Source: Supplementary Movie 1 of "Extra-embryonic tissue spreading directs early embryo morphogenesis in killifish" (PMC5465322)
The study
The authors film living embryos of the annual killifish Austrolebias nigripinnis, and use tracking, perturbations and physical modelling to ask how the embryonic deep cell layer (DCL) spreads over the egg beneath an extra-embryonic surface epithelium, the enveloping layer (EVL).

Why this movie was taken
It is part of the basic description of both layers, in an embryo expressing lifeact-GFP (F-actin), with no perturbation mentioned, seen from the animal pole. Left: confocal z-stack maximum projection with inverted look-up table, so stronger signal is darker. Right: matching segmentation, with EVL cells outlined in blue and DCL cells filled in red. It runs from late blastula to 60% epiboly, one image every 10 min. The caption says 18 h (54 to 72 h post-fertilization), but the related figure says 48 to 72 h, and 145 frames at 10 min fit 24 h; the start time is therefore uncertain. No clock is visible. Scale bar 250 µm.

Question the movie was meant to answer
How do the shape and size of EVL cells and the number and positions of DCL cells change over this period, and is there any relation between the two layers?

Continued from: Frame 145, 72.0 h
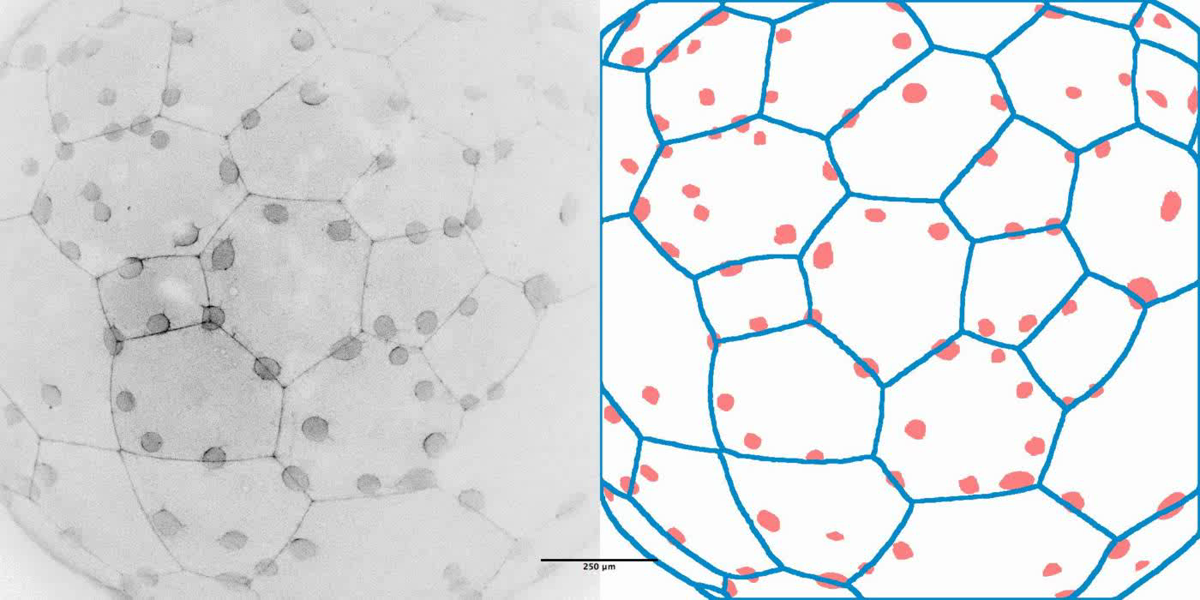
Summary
The EVL, a sealed epithelium, spreads over the yolk by enlarging existing cells, while deep cells disperse and divide beneath it. Times assume a 48 h start. From 48 to about 56 h spreading is slow and nearly stalls from 49.7 to 52.7 h. During this time at least a dozen EVL cells briefly show lifeact spots (48.2–53.7 h); those that can be followed contract about 65–110 min later and re-expand, none splitting. From about 56 h stretching dominates: borders thin and lifeact falls across the whole sheet, fitting a limited cortex spread over more area, with bleaching possible. Neither force nor the yolk syncytial layer is visible. Deep cells begin crowded, with no clear preference for borders, but by 52.7 h nearly all central ones lie near an EVL border. They follow borders that contract (54.5–55.7 h) and borders that stretch, yet also crawl: one leaves a corner after 66.3 h and divides by 69.7 h, while others exchange border positions up to 72 h. Marked divisions peak at 55–59 h, lull at about 61–67 h and return in a second burst at 67.8–70.2 h. Reversible adhesion to EVL borders plus protrusive crawling would explain this, but remains inferred.

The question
Largely answered as a description. EVL cells are unequal and mostly under about 200 µm across at 48.0 h; eleven central cells followed throughout each enlarge about 3.6- to 6-fold in projected area, the largest reaching roughly 360 µm. They stay polygonal, and no EVL division or fusion was seen. Total deep cell numbers cannot be compared because the embryo outgrows the field, but beneath those same eleven EVL cells deep cells rise from about 30 to 51 while the area grows 4.4-fold, so their density falls about 2.6-fold. The share within about 25 µm of a border goes from 77% at 48.0 h (69% expected by chance) to 97% at 52.7 h (64%), 94% at 61.7 h (49%) and 71% at 72.0 h (37%). The layers are therefore spatially related beyond crowding and spread together. This supports EVL guidance, but without perturbation it does not show that the EVL drives deep cell spreading. In the authors' companion movie with mild E-cadherin knock-down, many deep cells lie beneath EVL faces by the end, which favours adhesion over pure confinement, though I compared it only by eye.

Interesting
First, EVL spots are followed by contraction without splitting after a fairly regular delay (48.7–49.7, 50.7–52.0, 53.7–55.0 h). The sequence is clear; its cause is not shown here, although the authors attribute similar contractions in a companion movie to failed cytokinesis. These contractions could make EVL cells multinucleate and large before stretching. Image histone and myosin reporters every minute, then block mitosis or myosin separately.

Second, the quadrilateral EVL cell, which showed spots at 50.7 h, stays richer in lifeact than the sheet's average to 72 h yet widens roughly 1.4-fold from 61.7 h, much like its paler neighbours. Its cortex may remodel under load, or it may simply be thicker or express more reporter. The stretching is clear, the mechanics unknown. Laser ablation of its borders and photobleaching recovery of actin would test this.

Third, marked deep cell divisions come in two waves (55–59 and 67.8–70.2 h) with few between, and after the second more deep cells lie beneath EVL faces. Cell cycles may be loosely aligned, and division may help seed faces that borders would otherwise leave empty. Confidence is moderate because the visible area changes. Cell-cycle reporters with lineage tracking, and blocking deep cell division, would test both ideas.

